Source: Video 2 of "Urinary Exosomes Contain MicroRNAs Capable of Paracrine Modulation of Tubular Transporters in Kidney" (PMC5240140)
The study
The authors isolate exosomes (small membrane vesicles) from the urine of healthy volunteers, sequence their small RNAs, predict target genes, and test what exposure to the exosomes does in cultured human kidney epithelial cells.

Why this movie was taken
It is the no-exosome control for a companion movie in which cells receive exosomes labelled with PKH67, a green membrane dye. Here a sample without exosomes was put through the same labelling and added to live human collecting duct (HCD) cells in serum-free medium at 37 °C. Blue is a Hoechst stain marking cell nuclei; green is PKH67. Cell bodies and membranes have no marker of their own. Single panel, confocal microscope (Zeiss LSM780), followed for about 2 h; the methods give one image every 5 s, but many frames in the file are repeats, so the real interval per distinct frame is unsure. No clock or scale bar is visible in the first and last frames.

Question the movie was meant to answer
When the dye preparation is added without exosomes, where and when does green signal appear, if at all, relative to the cells?

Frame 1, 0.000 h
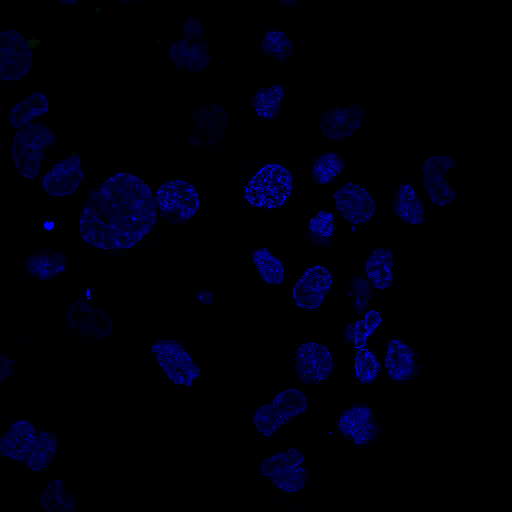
Human collecting duct cells are epithelial cells from the last segment of the kidney tubule, where they adjust water, salt and acid and face urine that carries exosomes shed upstream. Cells in general can take up such vesicles by endocytosis or fuse with them, receiving their lipids, proteins and microRNAs. PKH67 inserts its lipid tails into membranes, so it reports dye-bearing membrane rather than exosomes as such. In other work, leftover dye has formed vesicle-sized aggregates that cells also internalise, or has passed directly into plasma membranes. This control asks how much signal arises that way when no exosomes are present.

At the start, the cells carry essentially no PKH67: only one or two barely detectable specks lie near nuclei at the edge of the field, too weak to assign to a cell or to dye aggregates. Hoechst shows a sparse, uneven population, mostly with intact interphase nuclei of finely textured chromatin. One nucleus is several times larger than its neighbours, probably polyploid, while others are indented or lobed. A cluster of small, rim-stained lobes and a few compact, intense bodies suggest nuclear fragmentation or dying cells, though dimmer nuclei may simply lie out of focus. Cell borders are unmarked, so placing later dye inside or outside a cell will be inference.

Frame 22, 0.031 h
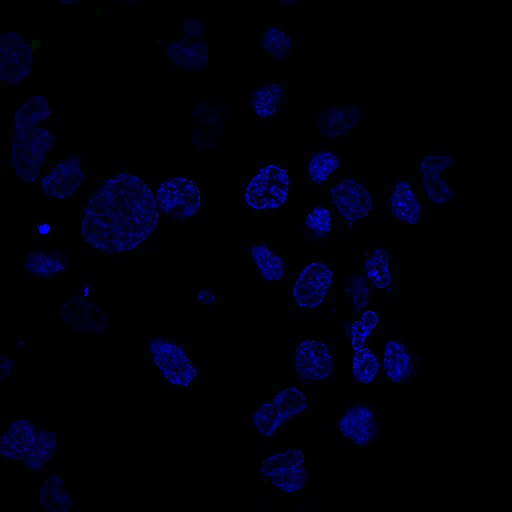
The cells show no PKH67 beyond the faint patches present at the start, and no sharp dye specks cross the field in these first two minutes or so. Dye aggregates in the medium should flash through the optical section from the moment they arrive, so this looks like a baseline: either very little dye is at the cells yet, or it hasn't been added. The patch beside the nucleus at the field's edge stays in place, as cell-associated background or autofluorescence would.

The nuclei keep their positions to within a small fraction of their width while their outlines change subtly, as expected of living, attached cells whose cytoskeleton pushes and pulls on the nucleus. In the brightest nucleus, the even chromatin texture gives way to a stained rim, unstained interior patches and a shallow notch. The nucleus has probably tilted or shifted through the optical section, exposing nucleoli or a fold; chromatin remodelling is less likely. The compact, intense body jitters back and forth, fitting a loosely attached dead cell or fragment. The rim-stained lobes neither condense nor scatter, so a stably lobed or micronucleated nucleus now seems as plausible as apoptosis.

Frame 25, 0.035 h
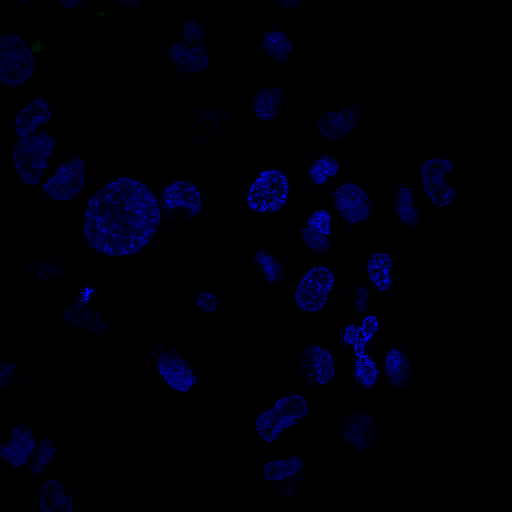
The cells are jolted between two successive images, about 15 s apart, and still carry no new PKH67. All the nuclei shift the same way in one step while some fade, others sharpen and new lobes appear. A simultaneous change across unconnected cells points to a movement of the dish or focus, as when the stage is touched or liquid is added, not to migration or chromatin remodelling. The faint patch at the field's edge shifts with its neighbouring nucleus, so it belongs to the cell or substrate.

The new optical section shows that the nuclei sit at different heights: a dim nucleus or lobe emerges beside a brighter one, and the rim-stained group gains a lobe and touches the nucleus below it. The intense sliver beside a dim nucleus widens nearly threefold in area into a knobbly cluster, so a larger mass of dense chromatin, possibly condensed chromosomes, lies mostly outside the section used so far. The separate compact, intense body that had been jittering disappears, either by leaving focus or because a loose dead fragment was swept away.

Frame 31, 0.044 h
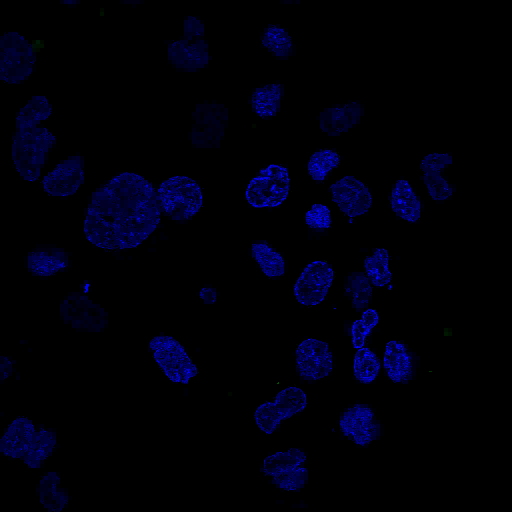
The dye preparation probably reaches the cells now. Sharp PKH67 specks, absent from every earlier image, appear immediately after the jolt: two flash up away from any nucleus and are gone by the next distinct image, then others appear near the two-lobed nucleus and in a nucleus-free area. Detector noise would not start at that moment, so these are probably small dye aggregates drifting through the section. In the companion exosome movie, a similar jolt also coincides with the first specks, which fits sample addition in both. Without a membrane marker the specks could be in medium, on a cell surface or inside cytoplasm, so uptake isn't shown.

The section returns close to its height before the jolt, and the rim-stained group loses its extra lobe and separates from the oval nucleus below, so the two are probably neighbours. The knobbly chromatin mass narrows to a sliver again as it leaves focus. The compact body that used to jitter does not return with its neighbours, so it was probably a loose dead fragment carried away. Tiny Hoechst-positive dots beside some nuclei may be micronuclei or DNA debris.

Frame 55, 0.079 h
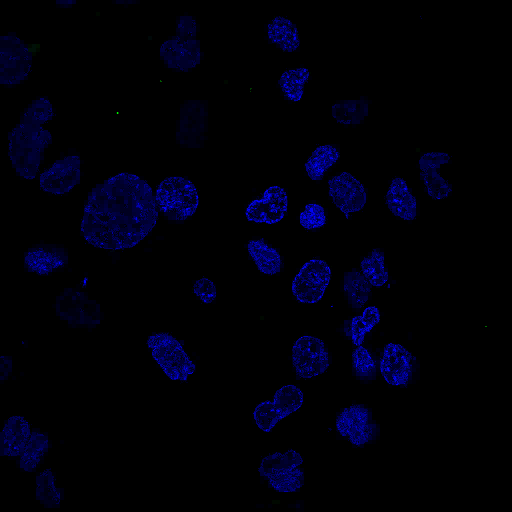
At least two collecting duct cells now move relative to their neighbours. The nucleus above the brightest one travels about its own width away from it, mostly within the first minute, then nearly stops, narrowing into a wedge. The visible centre of the brightest nucleus shifts the opposite way by nearly half its width, and two nuclei beyond the first shift less in its direction, while most others hardly move. Stage drift can't produce that divergence. The speed is too great for ordinary epithelial crawling and the motion decays quickly, so tensed cells have probably recoiled after a contact or substrate attachment gave way. It follows directly on the jolt, which could have triggered it, though nothing here reports the attachments.

The brightest nucleus gains a progressively deeper notch and larger unstained interior patches while its neighbours largely keep their outlines, so indentation or rotation during this movement is likely.

PKH67 specks appear and vanish at new places, mostly away from nuclei, as drifting aggregates would. Only the faint patches that were there before the jolt persist, so accumulation in cells remains undemonstrated.

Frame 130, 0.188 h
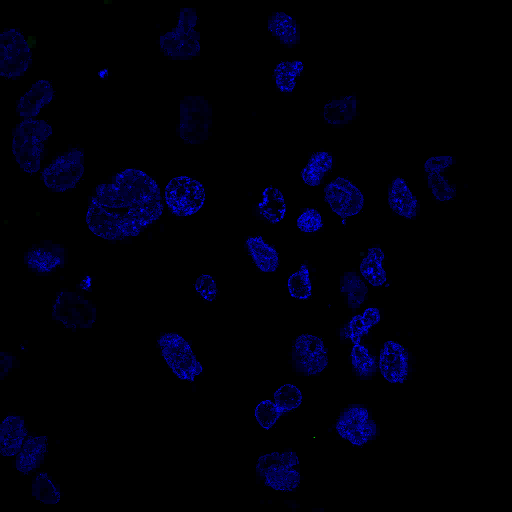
Two neighbouring collecting duct cells are probably tilting or lifting their nuclei partly out of the optical section. The oval nucleus first loses one side, shrinking within two to three minutes to a rim-stained body with a short tail, then nearly holds its shape. The brightest nucleus shrinks over the same period to a ring of chromatin clumps around an unstained interior. Each loses nearly half its visible area and about half its total Hoechst, without becoming brighter per area, while two close neighbours keep their size. Chromatin collapsing in apoptosis should concentrate the stain, so loss from the section fits better, through cell rounding, contraction or folding. The clumped ring could still be chromatin condensing against the envelope in one of them, as in early mitosis or death; no marker separates these.

The giant nucleus develops a cleft late on, suggesting an envelope fold, though sectioning could reveal one. A Hoechst-bright body enters and drifts past, probably dead-cell debris.

PKH67 still flashes only as transient specks; the faint patches present from the start do not build up, so the cells show no detectable accumulation.

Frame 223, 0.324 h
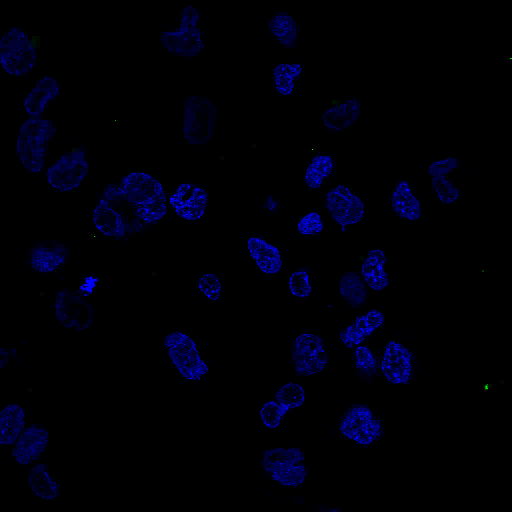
Large dye particles now cross the collecting duct cells for the first time. One passes inward from the upper corner over a couple of minutes; soon afterwards another comes into focus below the giant nucleus and travels several nuclear widths past the long nucleus to the field's edge. Their continuous paths fit dye aggregates carried by moving medium, without being held by cells. A few small specks behave differently: one stays at the edge of a dim nucleus, later softening, and two others, near the giant nucleus and above a central one, recur in place late on. Adhesion to cell or substrate is the simplest explanation, since uptake cannot be judged without a membrane marker.

The clumped-ring nucleus becomes a compact irregular mass that is about half again as bright, so its chromatin now does seem condensed, then a fading dot. Prophase to prometaphase fits, with rounding carrying chromosomes out of focus; death remains possible. The knobbly chromatin mass beside a dim nucleus grows about two and a half times in section and looks like mitotic chromosomes rising into view. The nucleus beside the giant one coarsens, possibly early prophase. No chromosome separation is seen.

The giant nucleus's cleft opens into a hollow between lobes, supporting a deep fold, though sectioning contributes.

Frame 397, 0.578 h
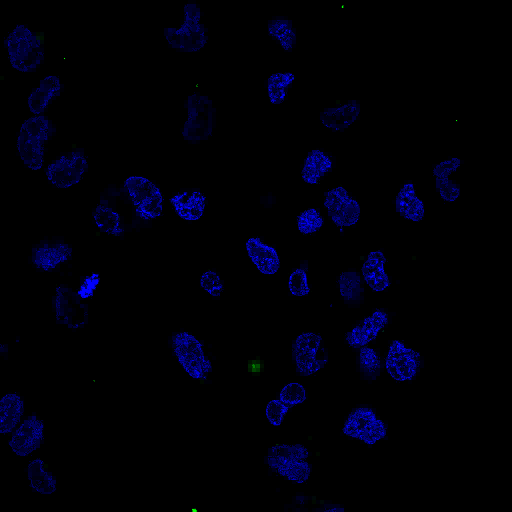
More large dye aggregates arrive, and one lingers among the collecting duct cells, but PKH67 doesn't build up across them. The lingering particle fades into view in a nucleus-free area near the touching pair of nuclei, wanders by about a nuclear width, is lost from view for a moment, then softens and stays nearly in place. At least one other bright particle enters from the right edge and travels several nuclear widths within two minutes without stopping, as suspended debris would. Loose attachment explains the first; carriage inside a cell can't be excluded without a membrane marker. The speck near the giant nucleus keeps recurring at the same spot, and another recurs beside the lobed nucleus at the lower edge, so some small specks have probably adhered, while the one above the central nucleus is gone.

The knobbly chromosome mass lengthens by about half into a dense bar, resembling a metaphase plate seen edge-on and strengthening the mitotic reading, though no chromatids separate. The dot left by the condensed nucleus flickers and almost vanishes, leaving its fate unresolved. The coarse nucleus beside the giant one hasn't condensed further, weakening prophase. The giant nucleus's lobes look nearly disconnected, probably because their bridge has left the section.

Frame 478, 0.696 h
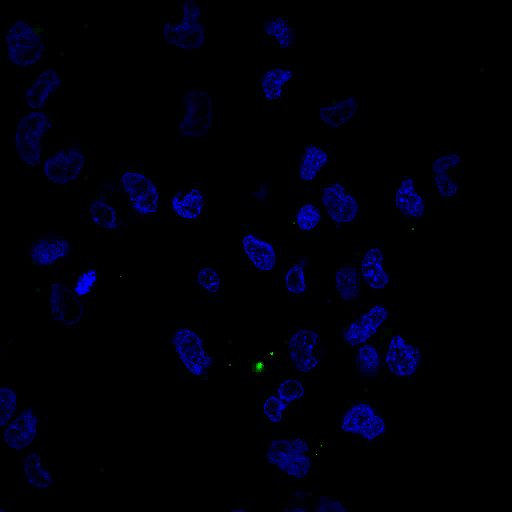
The collecting duct cells still show no general PKH67 build-up, but the large particle now stays for the whole interval in the nucleus-free area above the touching pair. It jitters by a fraction of a nuclear width, brightens and sharpens, dims, then brightens again, which fits one aggregate tethered to cell or substrate and bobbing through focus rather than dye accumulating. A particle inside a cell would look the same. Two specks flank it at the end, either passing aggregates or pieces shed from it. Smaller specks also keep their places beside the lobed nucleus and beside a dim upper nucleus, probably adhered.

The condensed nucleus's remnant reappears midway as a small, spiky chromatin cluster, then fades again. It was therefore probably hidden by focus, not lost, and the spikes suggest chromosome arms in a rounded prometaphase cell, though dying chromatin isn't excluded. The other mitotic cell keeps its dense bar at constant length without separating chromatids, as expected of a metaphase still aligning chromosomes or held by the spindle checkpoint. The nucleus beside the giant one stays coarse but uncondensed. The nuclei otherwise share a small stage-like drift.

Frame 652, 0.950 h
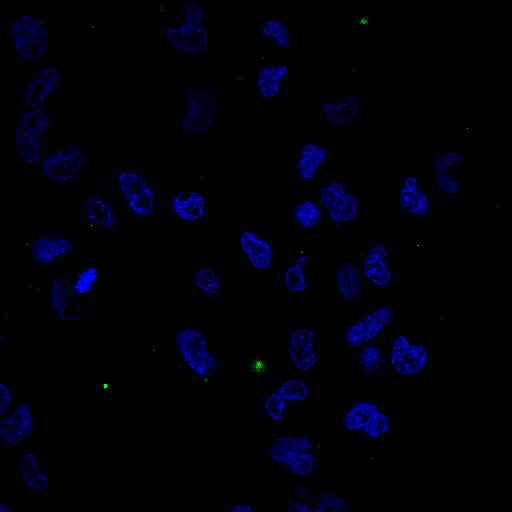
The collecting duct cells remain without general PKH67 build-up, although the preparation is delivering more particles and more of the small ones now stay. Specks keep their places beside the lobed nucleus, beside the giant nucleus and next to its coarse neighbour. At the tip of the long nucleus, a patch first barely visible brightens severalfold. Dye adding up there, or one attached particle rising into focus, would look alike. The large particle stays in the nucleus-free area throughout, flickering without growing, as a tethered aggregate would, and its two flanking specks soon disappear. A second compact particle appears above it, lingers for a couple of minutes, then moves off. Other bright particles near the lower-left nuclei and at the top of the field wander by a nuclear width or more, fitting drift.

The small tailed nucleus has not condensed further, and its tail sharpens into continuous chromatin, favouring a folded or tilted nucleus. The spiky chromatin cluster fades out again, leaving its fate open. The dense chromosome bar persists without separating, consistent with prolonged metaphase, while the coarse nucleus remains uncondensed.

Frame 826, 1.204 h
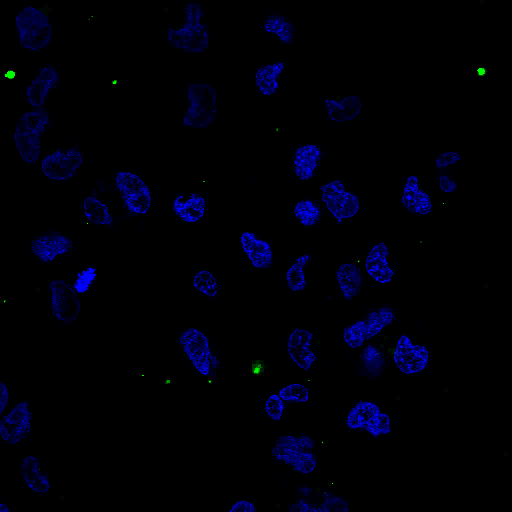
The collecting duct cells still show no general PKH67 build-up, but the set of dye specks attached among them is growing. The one just beyond the tip of the long nucleus stays throughout and nearly doubles in brightness before levelling off, and the speck by the giant nucleus's smaller lobe has now kept its place for most of an hour. Another recurs beside a small oval nucleus and shifts with it, and a bright one appears abruptly late on between two nuclei, where a faint patch had been since before the dye, and holds. Adhesion to cells or substrate is the simplest reading; endocytosed dye would look similar. The large particle softens, then sharpens nearly in place, as a tethered aggregate moving through focus would. Larger particles that appear elsewhere and move several particle widths between sightings are probably drifting.

The chromosome bar neither splits nor disperses, consistent with metaphase delayed by unaligned chromosomes or light stress. The elongated nucleus near the right gains a waist, and the C-shaped nucleus's lobes separate, probably through folding or sectioning, since their chromatin stays uncondensed.

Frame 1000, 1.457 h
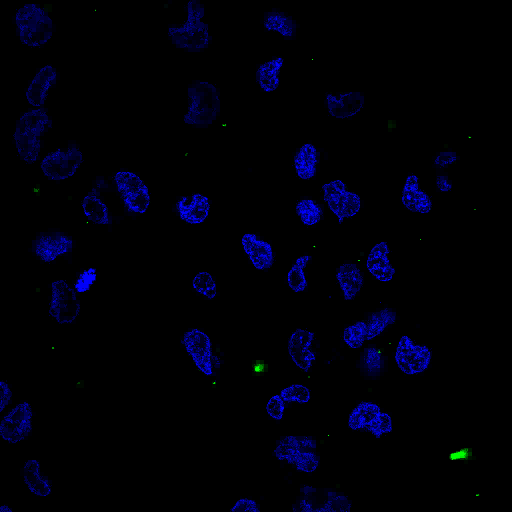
The collecting duct cells still show no general PKH67 build-up, but the control preparation has carried in a large rod-shaped particle that the cells fail to hold. It appears beside the blurred nucleus at the lower right, turns there with little displacement, then slips past the notched nucleus and leaves in progressively longer steps. This traceable path strengthens the drift reading for large particles. Transient contact with a cell, then release into moving medium, would explain the pause, but slow rotation near the substrate would too. The rod is probably aggregated dye or dye-coated debris.

Two small specks now recur beside the blurred nucleus; one becomes clear after the rod arrives and persists once it leaves. It may have been shed, though separate settling or a focus change is as likely. Older attached specks and the large tethered particle stay put without growing.

The chromosome bar still has not divided, so the likely metaphase delay continues.

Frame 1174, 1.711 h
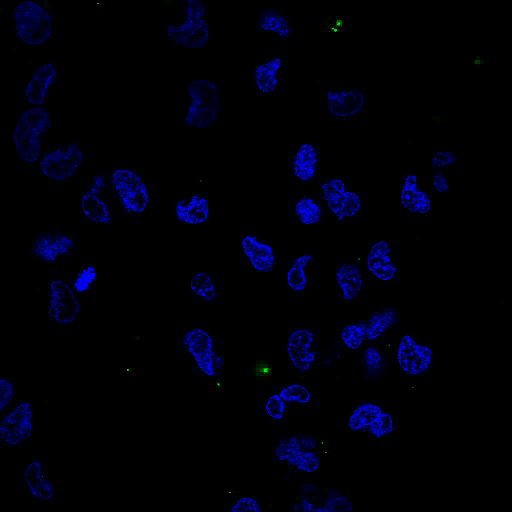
The collecting duct cells still show no general PKH67 build-up, though large dye particles pass more often. The rod slides to the edge of the field and leaves within about two minutes. Several bright bodies then cross the upper part of the field, changing number and position between sightings, as suspended debris would. One near the top edge appears to carry both Hoechst and PKH67, suggesting dye-coated remains of a dead cell, although chance overlap is possible.

A second small speck settles beside the lobed nucleus near the lower edge, next to the one already held there, and the two keep their spacing; those at the long nucleus's tip and between two nuclei also stay without growing. Adhesion remains the simplest reading. It isn't always lasting: the speck by the giant nucleus's smaller lobe, in place for well over an hour, is lost late on, and the one clarified after the rod's visit shifts to the other side of the blurred nucleus, then vanishes. The tethered particle shifts slightly and dims late on, probably through focus.

The chromosome bar remains undivided, extending the apparent metaphase delay. The notched nucleus changes outline without condensing, consistent with folding or sectioning.

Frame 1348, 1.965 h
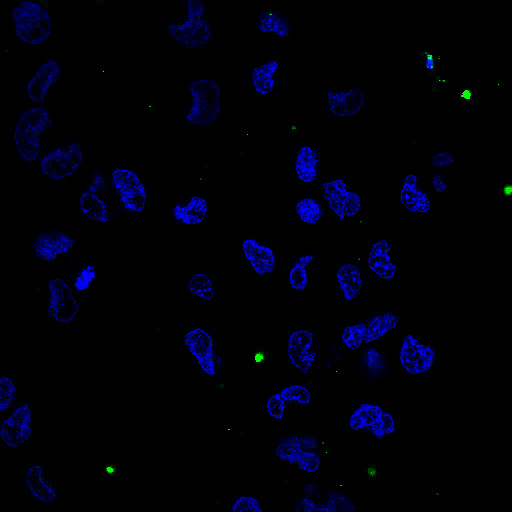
By about two hours the collecting duct cells still have no general PKH67 build-up, so any signal reaching them without exosomes remains particulate and sparse. The body carrying Hoechst and PKH67 travels several nuclear widths across the top right, turning as it goes. The two signals stay together, which makes chance overlap unlikely and strengthens the reading of dye-coated dead-cell remains. Other bright particles nearby mostly shift in a similar direction, so moving medium probably carries them.

The large particle that had lingered near the touching pair is finally lost. A second, separate particle arrives about a nuclear length away and both are visible together for several minutes; the first then slips toward the touching pair, fades and is gone. Its hold on cell or substrate probably failed after more than an hour, or it sank out of focus. The newcomer wanders nearby in small steps, ending close to the vacated site.

The specks between nuclei and beside the lobed nucleus hold without growing; the one at the long nucleus's tip fades, probably through focus. The chromosome bar remains undivided, so the apparent metaphase delay continues.

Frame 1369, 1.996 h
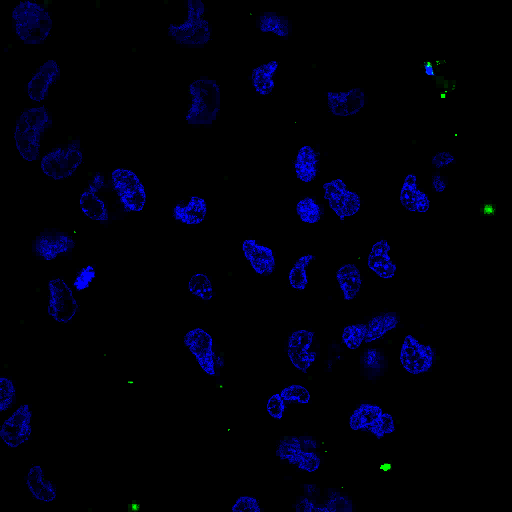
The collecting duct cells end these two hours without general PKH67 build-up, so the exosome-free preparation has delivered scattered particles rather than visibly labelling the cell population. The newcomer that had wandered to the lingering particle's old site shifts slightly, then disappears between views and does not return, as expected of an aggregate that was never firmly held, though it may only have left focus.

The body carrying Hoechst and PKH67 stops travelling and stays within a fraction of a nuclear width. It dims once and recovers while nearby nuclei stay sharp, so it is probably lodged on a cell or substrate and bobbing. Dye specks cluster beside it, perhaps on strands of dead-cell material. Other large particles now move in different directions, which argues against the single shared flow suggested earlier.

The speck at the long nucleus's tip sharpens again, supporting a focus change rather than loss. The other attached specks persist without growing, and the chromosome bar remains undivided.

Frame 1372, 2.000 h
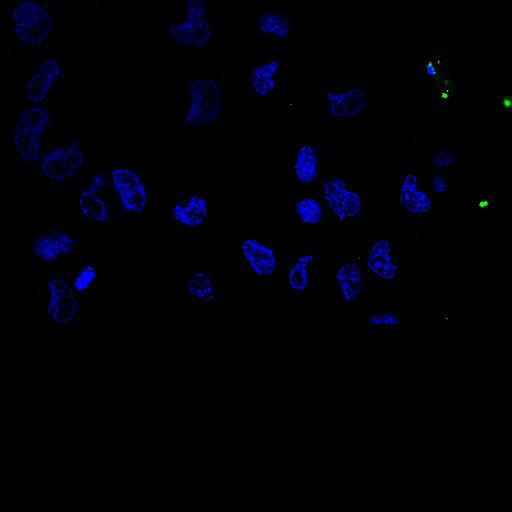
The collecting duct cells probably did nothing new in these last seconds. The final scan stopped partway, so the abrupt loss of every nucleus below a straight line, which slices through one of them, is not cell death or detachment. Above that line the nuclei keep their places and textures, and the chromosome bar is still undivided. The speck between two nuclei stays faint and fixed, as an adhered particle would, while the specks at the long nucleus's tip and beside the lobed nucleus can't be assessed.

The body carrying Hoechst and PKH67 barely moves, supporting the idea that it is lodged. A large particle near the right edge shifts slightly and sharpens, another appears above it, and small isolated specks change places, as suspended dye aggregates would.

Over two hours, then, the exosome-free preparation gave sparse particles, a few probably stuck among cells, without general labelling. Without a membrane marker, uptake of individual specks can't be excluded.

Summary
Human collecting duct cells line the last part of the kidney tubule and could take up exosomes from urine. PKH67 reports dye-bearing membrane or dye aggregates, so this exosome-free control tests what the dye preparation does alone. The cells began with only faint background patches and no sharp PKH67 specks. A jolt at 0.035 h, probably sample addition, was followed at once by the first transient specks and by a quick separation of neighbouring nuclei. Large particles drifted through from about 0.19 h. One lingered between nuclei from about 0.48 to 1.83 h before slipping away; a newcomer beside it vanished near 1.98 h. A few small specks held their positions from about 0.3 h, more from 0.8–1.2 h, probably adhered. A rod-shaped particle passed through around 1.46 h, and a body carrying both Hoechst and PKH67, probably dead-cell debris, lodged near the end. No general labelling developed.

Meanwhile several nuclei changed shape. One bright nucleus condensed and left view between 0.19 and 0.32 h, returning briefly as a faint cluster. Another cell held a metaphase-like chromosome bar from about 0.5 h to the end.

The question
Without exosomes, PKH67 appears only after the jolt at 0.035 h, as sparse particles that rise slowly to about 30 per image. Many drift; several stay beside nuclei, mostly without growing, although one at the tip of the long nucleus brightened manyfold between 0.4 and 1.1 h. The 0.000 and 0.079 h frames show the near-empty start, 0.696 h the large particle, 1.457 h the rod and scattered specks, and 2.000 h bright particles near the upper right. The companion exosome movie, a different field measured the same way, shows its first specks at a similar jolt, reaches over 70 by about eight minutes and nearly 300 by the end, roughly ten times this control. So leftover dye explains some particles, but not most of the signal seen with exosomes.

Whether any speck was internalised remains unknown: there is no membrane marker, focus shifts, and the last scan is incomplete. The control's limits matter too: dye aggregates can be taken up by cells (PMC7293335), and proteins or lipoproteins isolated along with exosomes can carry lipophilic dye into cells (PMC5699187), which a dye-only control may not reproduce.

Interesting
1. One cell keeps a dense chromosome bar of constant length for about 1.5 h without separating chromatids, and part of this mass was visible at 0.035 h. This could be a spindle-checkpoint delay; strong illumination is known to prolong mitosis in human cells (PMC10620154), and serum-free medium could contribute. I am fairly confident it is mitotic, less so that it is delayed. Test with tubulin and H2B reporters, varying light dose, Hoechst and serum.

2. The brightest nucleus notches (0.079 h), loses half its visible chromatin without brightening (by 0.188 h), then becomes a compact, brighter mass and mostly leaves view, with a faint remnant at 0.696 h. Mitotic entry with rounding, or death, would both fit; I am unsure which. Test with z-stacks, phospho-histone H3 and a caspase reporter.

3. Several nuclei become indented or lobed, and the giant one appears as two bodies by 0.696 h. Cytoskeletal forces or a weak lamina could fold them, and the giant one may be polyploid. The changed shapes are clear, but focus drift could explain much of them. Test with three-dimensional lamin imaging, DNA-content measurement and actomyosin inhibition.

